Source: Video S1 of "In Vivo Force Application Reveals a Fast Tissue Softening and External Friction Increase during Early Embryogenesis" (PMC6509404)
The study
The authors inject a single magnetic bead (4.5 µm) into a living Drosophila embryo, let the embryo develop over a permanent magnet so that the bead is taken into a chosen tissue, then pull the bead with an electromagnet to measure tissue mechanics.

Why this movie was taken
It is part of the description of the injection method; the caption mentions no pulling force. Left panel: embryo expressing Resille-GFP (green, cell outlines) during cellularization, when cell membranes extend inward, with an XZ side view on top and an XY surface view below. The bead is magenta (beads are autofluorescent and, in this method, coated with a GFP-binding nanobody). Scale bar 10 µm. Right panel: transmitted-light movie of a larva injected with a bead at the pre-blastoderm stage; a white arrow marks the bead. The larva's genotype and the frame intervals are not stated. The left panel is black by the last frame.

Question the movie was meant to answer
Where is the bead, and how do the embryo and, separately, a larva injected earlier look and behave with a bead inside?

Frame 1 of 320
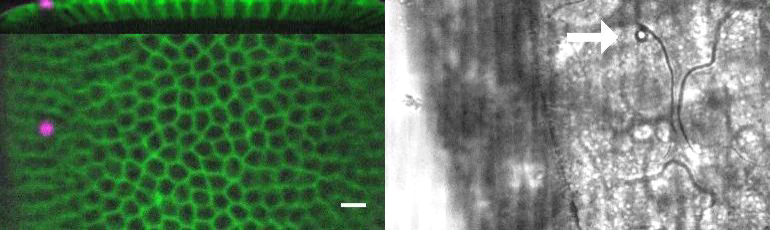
Two separate animals show how a Drosophila body accommodates a 4.5 µm bead. In the embryo, thousands of nuclei sharing one cytoplasm are being enclosed as cells: plasma membrane grows inward between them, fed by vesicle delivery, with actomyosin at the advancing furrow tips (known from other work). Resille-GFP marks these membranes. They already form a closed polygonal network at the surface and stand as a palisade of lateral walls in the side view, so cellularization is under way; one frame cannot show its rate. The bead sits toward the curving edge of the embryo and, in the side view, at or just above the apical surface rather than deep among the lateral membranes. Its nanobody coat could bind GFP-tagged membrane, but attachment is not demonstrated here.

The larva was injected before the blastoderm formed, so it has completed embryogenesis with a bead inside. Air-filled tracheal branches stand out as dark, winding tubes because gas refracts light strongly; the granular tissue around them is probably lipid-rich fat body or gut. The arrowed bead lies at the visible end of one branch, though overlap in depth could create that contact. The movie tests where beads settle and whether the animals carrying them develop and move; no pulling is described.

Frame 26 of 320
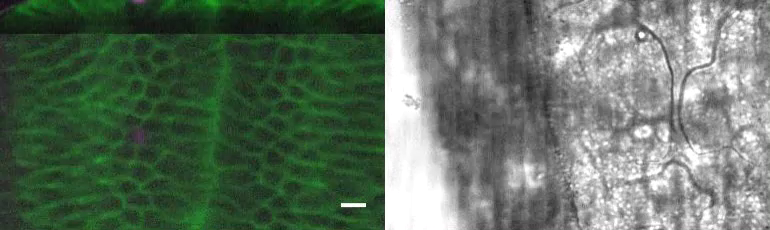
The embryo finishes enclosing its cells and goes into gastrulation, folding its presumptive mesoderm inward along the ventral midline. In the side view the lateral membranes first reach deeper and their sharp lower edge blurs out by about frame 7, as expected when the furrow front advances. The surface polygons then become irregular, a few cells stay visible in a narrowing groove, and by frame 21 the flanks meet at a Resille-GFP-rich seam. In other work, Twist and Snail drive this through apical actomyosin; myosin is not labelled here. Outlines beside the midline lengthen toward it. The furrow probably pulls on them, since invaginating mesoderm stretches neighbouring ectoderm in other work (PMC11081494), but walls leaning toward the groove would also look elongated in one plane.

The bead hardly moves until frame 18, then shifts roughly 40 µm toward the midline, slowing as the seam settles. It stays outside the seam, and nearby cells move the same way, so it probably travels with the lateral epithelium. It fades while leaving the top of the side view, so dimming more likely reflects an apical position beyond the imaged depth than internalization.

The larva is shown as a held still, with its first new image at frame 26, so nothing can be said yet about whether it moves.

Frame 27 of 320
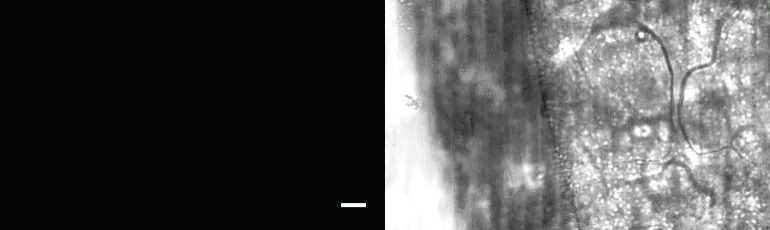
The larva shows no clear movement of its internal organs in this single step. The bead and the main tracheal branches beside it keep their places. Only the inner border of the dark flank band, probably cuticle and body-wall tissue seen partly edge-on, shifts slightly outward, most at one end. The debris outside the animal grows softer at the same time. A slight change of focus through the curved flank therefore explains the border's shift best. A small body-wall contraction or tilt could add to it, and one step cannot show a rhythm. The bead's constant place relative to the trachea fits lodging in or against internal tissue, but with so little movement it does not yet test whether the bead is held there.

The embryo recording has ended, so its black panel says nothing about Resille-GFP loss or embryo health, and the bead's fate after furrow closure remains unknown.

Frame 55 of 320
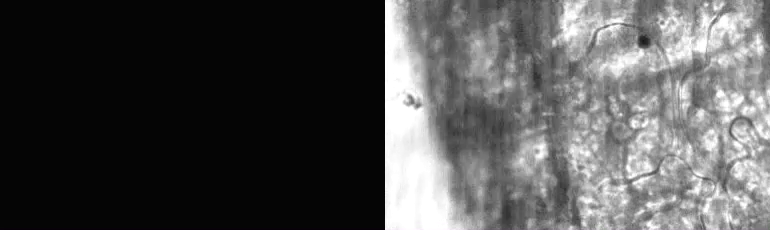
The larva's internal organs are now seen at a different depth, and late in the interval its soft tissue is also displaced. Up to about frame 46 most of the change is focal: the bead turns from bright-centred to solidly dark, debris outside the animal sharpens too, and fine droplet-like granules give way to larger rounded profiles, perhaps fat-body cells or gut folds, threaded by thin, looping tracheal branches.

This plane corrects the earlier notes: the trachea arches on past the bead, so the bead lies alongside a continuing branch, not at its tip.

Between frames 50 and 55 the arch's flank-side limb moves toward the bead as the body-wall border shifts inward, while the bead moves only slightly. An oblique band, possibly muscle, appears below it. Body-wall contraction pressing on haemolymph-bathed organs probably explains this, though rolling could contribute. Because the bead stays beside its branch, local lodging remains likely, but attachment is unproven.

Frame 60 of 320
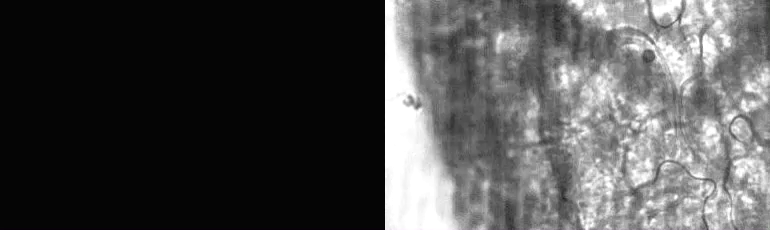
The larva's soft tissue is being pushed inward and along the body near the bead, most plausibly by a local body-wall contraction. The dark body-wall region spreads over the flank-side limb of the tracheal arch, most strongly from frame 58, and a new tracheal loop slides into view beyond the arch. The looped branches farther along barely move, and debris outside the animal stays put, so this is uneven internal deformation rather than stage drift. In other larvae, segmental muscles shorten individual segments while haemolymph transmits pressure to loosely tethered organs; rolling could contribute here.

The bead shifts about one bead diameter, roughly 5 µm, along with the nearby bend of the trachea, and stays tucked against its inner side. That shared movement strengthens the case for lodging in local tissue, although confinement between organs would look similar. Its flickering bright centre probably reflects small depth changes. The oblique band blurs into a broad dim area, so its identity as muscle remains uncertain.

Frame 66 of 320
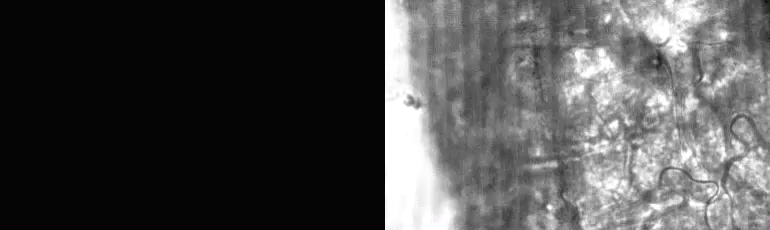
The larva is still contracting or resettling, and its tissue layers are sliding past one another. Near the flank, oblique streaks sharpen and move along the body by about one and a half bead diameters, while looped tracheae at the same level shift much less. This shear fits body wall moving over softly tethered organs. The streaks could be muscle fibres or cuticle folds. Debris outside the animal stays put, which argues against stage drift.

Near the bead, the tracheal loop beyond the arch travels steadily the same way, closing in on the bead, so local tissue is probably being compressed along the body axis. The arch's flank-side limb is lost from view in the darker tissue. The bead shifts less than its own diameter and turns from a dark disc to a ring, then a bright-centred spot, probably a small depth change. By frame 66 the trachea touches or overlaps it, so bead and trachea move together but not rigidly. This favours a bead held in compliant tissue over one fixed to the tracheal wall.

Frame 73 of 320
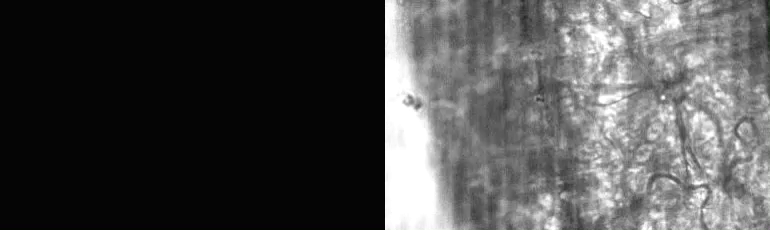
The larva's internal tissue is now being carried along the body axis, and the bead goes with it. Until about frame 68 the bead moves little, then it travels at a nearly steady pace through frame 73, for a total of roughly three bead diameters (about 13 µm). Fine transverse branches or fibres beside it move the same way by somewhat less, while the tracheal loops farther along barely move and the debris outside stays put.

The tissue between must therefore shorten. The tracheal branches beside the bead swing together into a Y-shaped junction or crossing, and a wider loop bows out next to them. In other work, cuticular rings (taenidia) keep tracheae open while the tubes bend, so buckling without collapse is plausible here. Segmental body-wall contraction probably drives the compression, though rolling could add to it.

The bead blurs at frame 68, then regains a bright centre, consistent with a depth change. Its unequal movement with its neighbours again suggests lodging in compliant tissue.

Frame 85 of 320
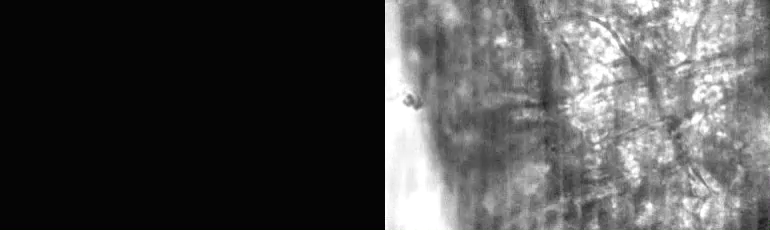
The larva's internal tissue keeps sliding along the body axis, and the bead travels with the neighbouring tracheal junction almost as a unit. The bead slows between about frames 77 and 80, then picks up again to frame 84, covering roughly two and a half bead diameters while the debris outside stays put. The thin transverse branch beside them keeps nearly the same offset from the bead, which strengthens the case for local lodging, although both could simply be carried in the same tissue. The uneven pace fits a pull that eases and renews, probably body-wall contraction.

Behind them, a long, fairly straight trachea sharpens from frame 81 onward, so slack there may be drawn out while tissue ahead is crowded. The loops ahead hold their place to about frame 79, then blur and vanish, probably by leaving the focal plane. Transverse streaks also appear at the inner flank, perhaps cuticle folds or muscle fibres in a contracting body wall. Rolling would explain the depth changes equally well.

The bead gains a dark rim by frame 83, then is hard to distinguish from the junction by frame 85; that does not mean it detached.

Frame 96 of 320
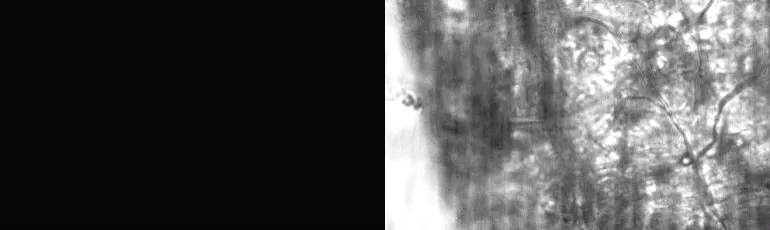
The larva's internal tissue is coming to the end of its slide along the body, and the bead has travelled with it. The tracheal junction creeps only about one bead diameter up to frame 91, when the bead reappears just beyond it. The bead therefore stayed local while it was hard to see.

The tissue then probably changes depth as much as position. At frame 92 several looping tracheal branches sharpen almost at once, including a U-shaped loop that is gone by frame 94. Between frames 92 and 96 the limb farther from the flank sweeps outward and along the body by one to two bead diameters, while the bead moves about one, mostly away from the flank. Continued rolling or relaxation of the body wall could explain this; the flank border and outside debris barely shift.

By frame 96 the dark-rimmed bead sits where the branches converge. Its unequal motion still fits compliant lodging better than rigid attachment. The limbs bend yet remain continuous and dark, so they probably stay gas-filled.

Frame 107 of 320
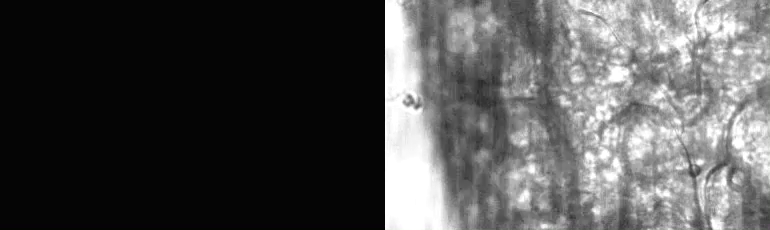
The larva's body wall and internal tissue are now sliding in opposite directions along the body. The bead and adjoining trachea move one way by just over a bead diameter up to about frame 103, then ease back slightly. A fine transverse line near the flank, perhaps a cuticle fold or thin trachea, creeps roughly two bead diameters the other way. The outside debris stays still, so this is shear within the animal, probably as contracting or relaxing body wall passes over loosely held organs; rolling could also move different depths oppositely.

The movement also separates the tubes: by frame 100 the limb farther from the flank has pulled clear and curves past the bead. The "junction" of earlier notes was therefore probably an overlap of two branches. The bead remains on the flank-side branch, the strongest sign yet of close association with that branch or its surrounding tissue, though not proof of attachment. That branch's far part blurs while a coil appears beside the other limb, so the tissue is also changing depth.

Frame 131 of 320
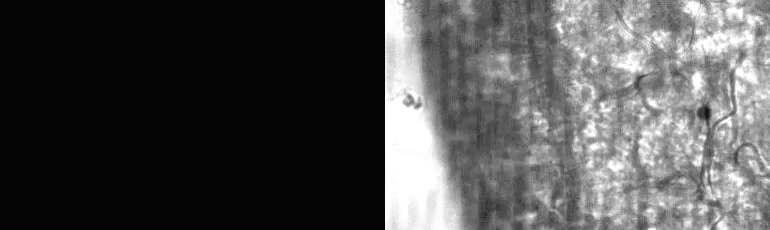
The larva's deeper tissue reverses and recoils along the body, back the way it came, probably as the contraction that carried it relaxes. The return is fastest between about frames 111 and 115 and slows toward frame 131, as expected of a soft, elastic body coming to rest; larval bodies behave viscoelastically in other work (PMC9199175). An opposite contraction or rolling could also produce it. The bead travels back between four and five of its own diameters, about 20 µm, recovering nearly half of its earlier advance. A looped trachea beside it covers only about a third of that distance, a side branch toward the flank about half, and the outside debris none, so the tissue is deforming unevenly. The farther tracheal limb changes from a smooth arc to a sharply kinked tube, so slack is probably being put back into it, yet it stays dark and continuous.

The bead turns from bright-centred to solidly dark and the thin branch beyond it disappears, most simply through a depth change. Both limbs now meet a shared stem that moves with the bead, so my preference for an overlap over a junction was too strong; a true fork or two closely apposed tubes would fit. The bead keeps beside this stem through both the advance and the return, which favours lodging at this site without proving adhesion.

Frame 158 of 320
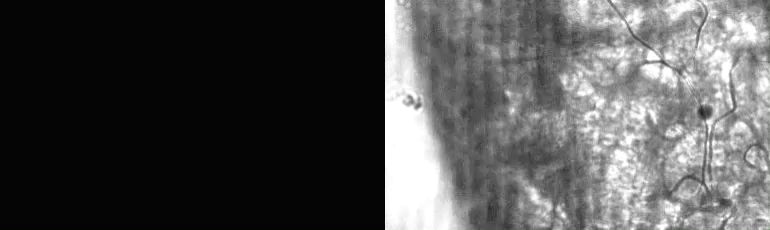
The larva's tissue around the bead has settled into a pause, and slow tilting or settling in depth now reveals more of its tracheal network. The bead moves by only a small fraction of its diameter, and the kinked limb beside it keeps its shape. An arched branch farther along appears by frame 140. From frame 145 a flank-side branch sharpens toward the bead, joined by a long oblique branch by frame 158. Rounded bright profiles, perhaps fat-body cells or large lipid droplets, appear beneath it. These gradual appearances without bead movement fit a change in depth better than tracheal growth.

The flank-side tube now seems to continue past the bead, crossing it as a dark stripe, so the bead lies directly against, over or under that tube; projection cannot say which. The "shared stem" of my last note resolves into two closely parallel tubes. The crossing tube stays continuous, with no visible sign that the bead blocks it, though airflow is not measured.

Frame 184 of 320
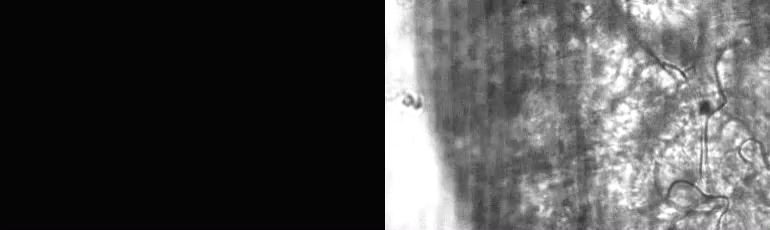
The larva's tissue stays close to rest around the bead, while neighbouring tracheae keep bending and changing depth. The bead moves only about a third of its diameter. From about frame 171 the kinked limb beside it swings toward the flank by up to roughly one bead diameter and now appears to touch the bead. The limb bends without breaking, so slow body-wall tension, rolling or organ resettling is probably deforming soft tissue around a locally held bead.

On the flank side, the oblique branch resolves into two fine twigs and a second branch shows a forked tip. By frame 184 they seem to meet, probably through alignment or a shift in focus rather than new growth, because they were already close and their outer parts blur at the same time. The faint stretch between the oblique branch and the bead comes and goes, so my claim that one continuous tube crosses the bead was too firm. A looped trachea farther along sharpens, again fitting a change in depth.

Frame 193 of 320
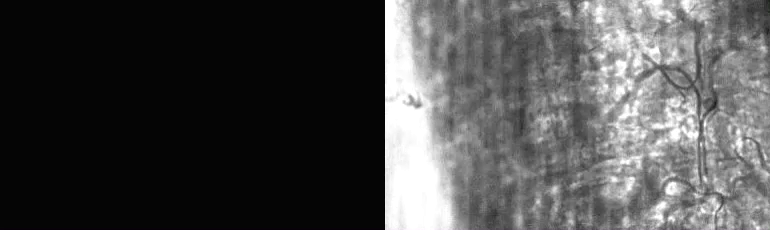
The larva's tissue tilts or settles in depth again, showing that the bead sits in the angle between two converging tracheae. From frame 187 the flank-side twigs sharpen, and by frame 191 one runs unbroken past the bead's flank side to the stem. The kinked limb curves around its far side and meets or closely approaches the same stem. Tubes this well formed appearing within a few frames must be coming into focus, not growing. This corrects my frame 158 reading: the tube passes beside the bead rather than across it.

The bead shifts less than its diameter, mostly between frames 185 and 189, while the kinked limb closes in by a similar amount. By frame 193 the bead pales as the tubes sharpen, so their depths probably differ slightly. Being cradled between flexible, gas-filled branches would explain the bead's loose co-movement without adhesion. Fine oblique streaks nearer the flank, possibly muscle fibres or cuticle folds, also sharpen, so body-wall movement or rolling probably contributes.

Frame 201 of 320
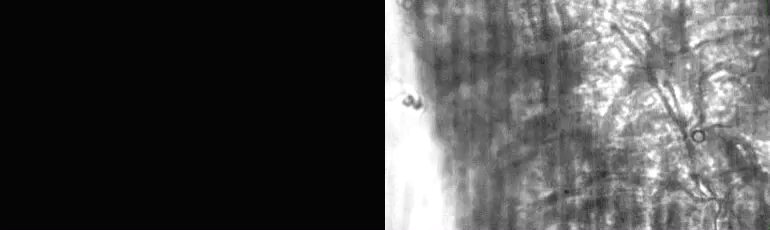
The larva's tissue is moving along the body again, in the same direction as the first long slide, which ends the pause and pulls the slack out of the tracheae behind the bead. The bead travels about two and a half of its diameters (roughly 12 µm), mostly along the body and about one diameter toward the flank. It moves slowly at first and clearly faster from about frame 198. The flank-side twigs' crossing moves less, so the curved twigs straighten into taut-looking oblique tubes; the kinked limb also straightens. The tracheal loop ahead shifts far less than the bead, so tissue there is being shortened. Renewed body-wall contraction probably drives this second slide, with rolling as an alternative.

A fine branch on the side away from the flank swings like a tether, its near end keeping to the bead while its far part lags. This is good evidence for local holding, by tissue or adhesion, but cradling alone remains possible.

The bead resolves into a bright-centred ring as the stem blurs, so depth is changing too.

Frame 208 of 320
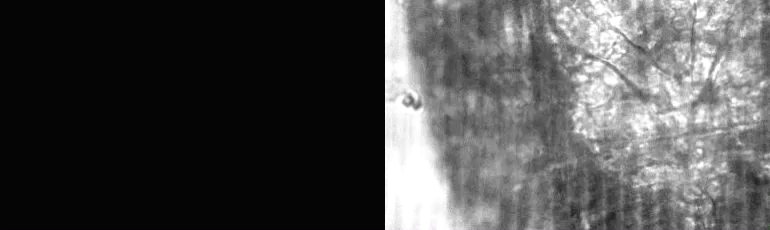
The larva's interior is now seen at a different level, while the bead's slide along the body slows. Through frame 203 the bead moves further the same way by roughly two-thirds of its diameter, and the flank-side tracheae beside it blur. By frame 205 those tubes are largely gone and other branches are sharp. Outside debris stays in place but changes slightly in appearance, so refocusing probably contributes, alongside rolling or body-wall movement.

The bead's ring gives way to a tiny bright spot that continues its path, covering about another half diameter by frame 208. This is probably the same bead out of focus, acting as a small lens, rather than a bead released from its site.

Several thin branches converge on a dark, roughly triangular node, perhaps a blurred tracheal fork or the body of a branched tracheal terminal cell. Long, straight streaks sharpening between node and bead could be muscle fibres or cuticle folds. With its neighbours out of view, the bead's local holding cannot be tested here.

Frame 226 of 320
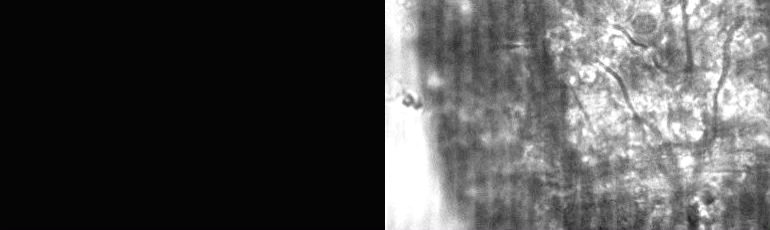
The larva's tissue around the bead is still sliding along the body, probably driven by body-wall contraction, with rolling as an alternative. The bead moves about 3.5 of its diameters (roughly 16 µm), fastest between frames 217 and 223. The bright spot develops into a bright-centred ring by frame 214, then a dark disc by frame 223, along one continuous path. This supports my reading that it was the out-of-focus bead.

The dark triangular node travels a similar distance in the same direction, keeping a roughly constant offset from the bead; both probably ride in the same tissue. By frame 226 the node looks more like a tracheal bend or fork than a cell body. The branch leading into it lengthens in view, and the flank-side branch steepens as its near end advances more than its far end, so the tissue behind is being stretched. The long streaks stay closer to their original level as the node approaches, fitting body-wall muscle or cuticle folds sliding over internal tissue, although their changing focus leaves their identity uncertain.

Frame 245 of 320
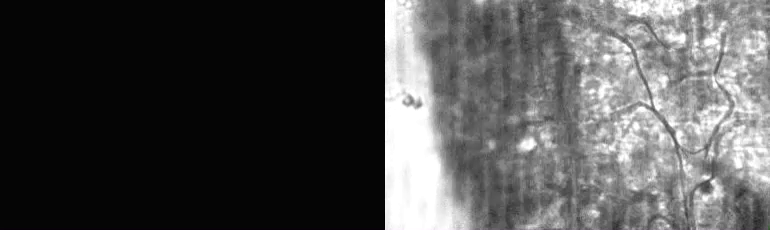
The larva's internal tissue stops sliding and slowly recoils, probably as the body-wall contraction that carried it relaxes, though rolling could contribute. The bead barely moves until about frame 232, then drifts back by roughly one diameter (about 5 µm) by frame 245, while debris outside the animal stays put. As it returns, the trachea leading toward it from farther along the body changes gradually from nearly straight to bowed. This suggests that the stretch noted earlier is now becoming slack; the tube bends but stays continuous.

A depth change also sharpens the network. The dark triangular node resolves by frame 239 into at least two closely apposed or crossing tubes, correcting my reading of a single bend or fork. One tube curves tightly along the bead's flank side and moves back with it, again favouring local lodging without proving adhesion. A curved link between this cluster and the flank-side branch comes into focus by frame 235, too quickly for growth. The flank-side branch's paired strands close together, probably by tilting or realignment.

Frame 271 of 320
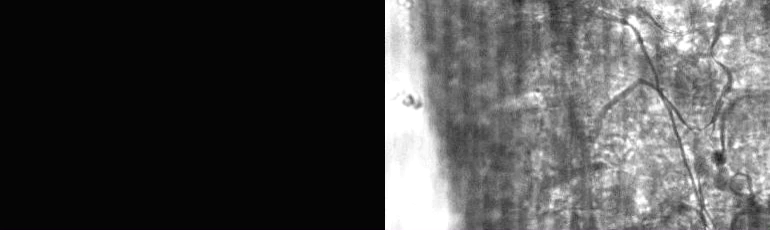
The larva's internal tissue keeps recoiling along the body and then comes almost to rest, extending the relaxation noted earlier. The bead moves back by about 2.5 of its diameters (roughly 12 µm), mostly before frame 262, and drifts slightly away from the flank. The curved link and limbs move the same way by somewhat less, so the tissue between link and bead shortens by about a fifth. Relaxing body wall is the probable driver, though rolling could contribute.

Tilting or a depth change also separates the tubes. The paired strands I described as closing are now two distinct tracheae: a long one straightens obliquely past the bead, while the oblique flank branch crosses it and leads into the link. Fine twigs at the link's ends resemble terminal branches.

Another trachea arches to the bead from the side away from the flank. The stretch curving beyond the bead is lost from view by frame 258, so this is not necessarily the tube's true tip. A coiled loop sharpens nearby and nears the bead even as the bead stalls, again showing uneven movement in compliant tissue.

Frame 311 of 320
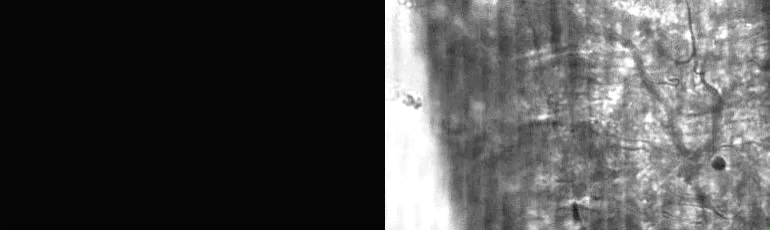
The larva's interior makes a small shift along the body and partly springs back, while a depth change separates the bead from the larger tracheae. The bead wanders by less than half its diameter until frame 291, advances about two-thirds of a diameter by frame 298, then recovers roughly half a diameter by frame 311. The base of the curved tracheal link makes nearly the same excursion, so both probably ride in one elastic, softly held tissue. Weak body-wall contraction and relaxation could drive it, with rolling or refocusing contributing.

From frame 291 the link and long trachea blur into thick bands as the bead sharpens into a crisp dark disc. Fine transverse lines and bright flank streaks, perhaps thin tracheal branches, muscle fibres or cuticle folds, sharpen with it. The bead therefore lies at a different depth from these larger tubes here, weakening my idea that it is cradled between them. A thin branch passing close beside it is a better candidate for contact, though adhesion remains unproven.

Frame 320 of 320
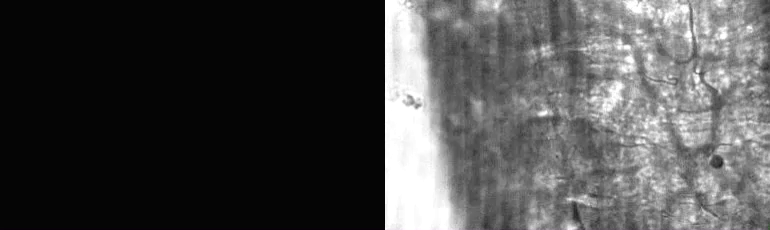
The larva's tissue is almost at rest, with only a faint continuation of the earlier recoil. The bead creeps back by about a fifth of its diameter, and the nearby bend of the tracheal link moves similarly, again fitting a shared, compliant tissue. The base of the link and a hooked twig farther along become clearer by frame 320, probably through a slight depth change. The thin branch keeps curving close past the bead, so it remains the best candidate for contact.

Over the recording, the bead has been carried twice along the body and only partly brought back each time, yet it has kept to the tissue around it, and nearby tracheae have stayed dark, so probably gas-filled. In other work, larval haemocytes can wrap large foreign objects in melanised capsules (PMC4778902); no thick capsule is visible here, and the bead's earlier bright centre argues against heavy melanisation, though a thin cell layer could be missed. The animal evidently reached larval life with the bead inside; normal health, the host tissue and adhesion remain untested.

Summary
In the embryo (frames 1–26), Resille-GFP first outlines cells whose membranes are still growing inward (to about frame 7). The sheet then folds at the midline and closes into a seam by frame 21, as in ventral furrow formation, which other work attributes to apical actomyosin constriction. The bead stays near the apical surface, shifts roughly 40 µm toward the midline once the groove forms, and fades without visibly entering the fold. The recording ends by frame 27.

The larva, a separate animal, is a held still until frame 25. It has soft organs threaded by dark, probably gas-filled tracheae. Its internal tissue goes through two out-and-back movements along the body. It slides one way (about frames 55–103), recoils by nearly half (107–131) and pauses (131–184). It slides the first way again (193–229), recoils by about half (232–271) and nearly rests by frame 320. Debris outside stays put, so the animal is deforming or rolling; body-wall contraction and relaxation are the likely driver. The bead moves with nearby tissue, ending roughly eleven to twelve of its diameters from its start, while focal depth changes repeatedly. Frame intervals are unknown, so rates cannot be given.

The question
The movie answers partly. In the embryo, the bead sits at or just above the apical surface near the embryo's edge (frame 1), and cellularized tissue still folds into a furrow (by frame 26). Internalization is not shown, and the bead's later fate is unseen.

The larva reached larval life with a bead inside. The bead lies among internal tissue near fine tracheae (frames 1, 131, 320) and moves with its surroundings in both directions (68–85, 107–131, 217–271), although it blurs at times (85–91, 203–214). The larva's tissue moves and nearby tracheae stay continuous. Host tissue, adhesion, normal health and whole-animal behaviour such as crawling are not shown.

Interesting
1. The larval bead keeps company with tracheae through both slides and returns, but their spacing changes and larger tubes focus at another depth (frames 291–311). It may be lodged in compliant tissue such as fat body or gut. Local retention is fairly certain; the host is not. Membrane and tissue markers with confocal stacks or electron microscopy would identify it.

2. Larval tissue shears unevenly and recoils only partly, twice: the bead returns about 20 µm (107–131) and about 16 µm (232–271), while some tracheae beside it travel much less. This could reflect elastic tethering, muscle relaxation or an opposite contraction. The reversals are clear; their cause is not, because rolling could contribute. Muscle-labelled volumetric imaging, with and without muscle silencing, would separate them.

3. No thick melanised capsule is visible around the bead, whose bright centre reappears repeatedly. A bead present since before the blastoderm may escape haemocyte encapsulation, or size, coating or location may matter. Confidence is low, since a thin cell layer could be missed. Labelled haemocytes, comparing coated with uncoated beads and early with larval injection, would test this.

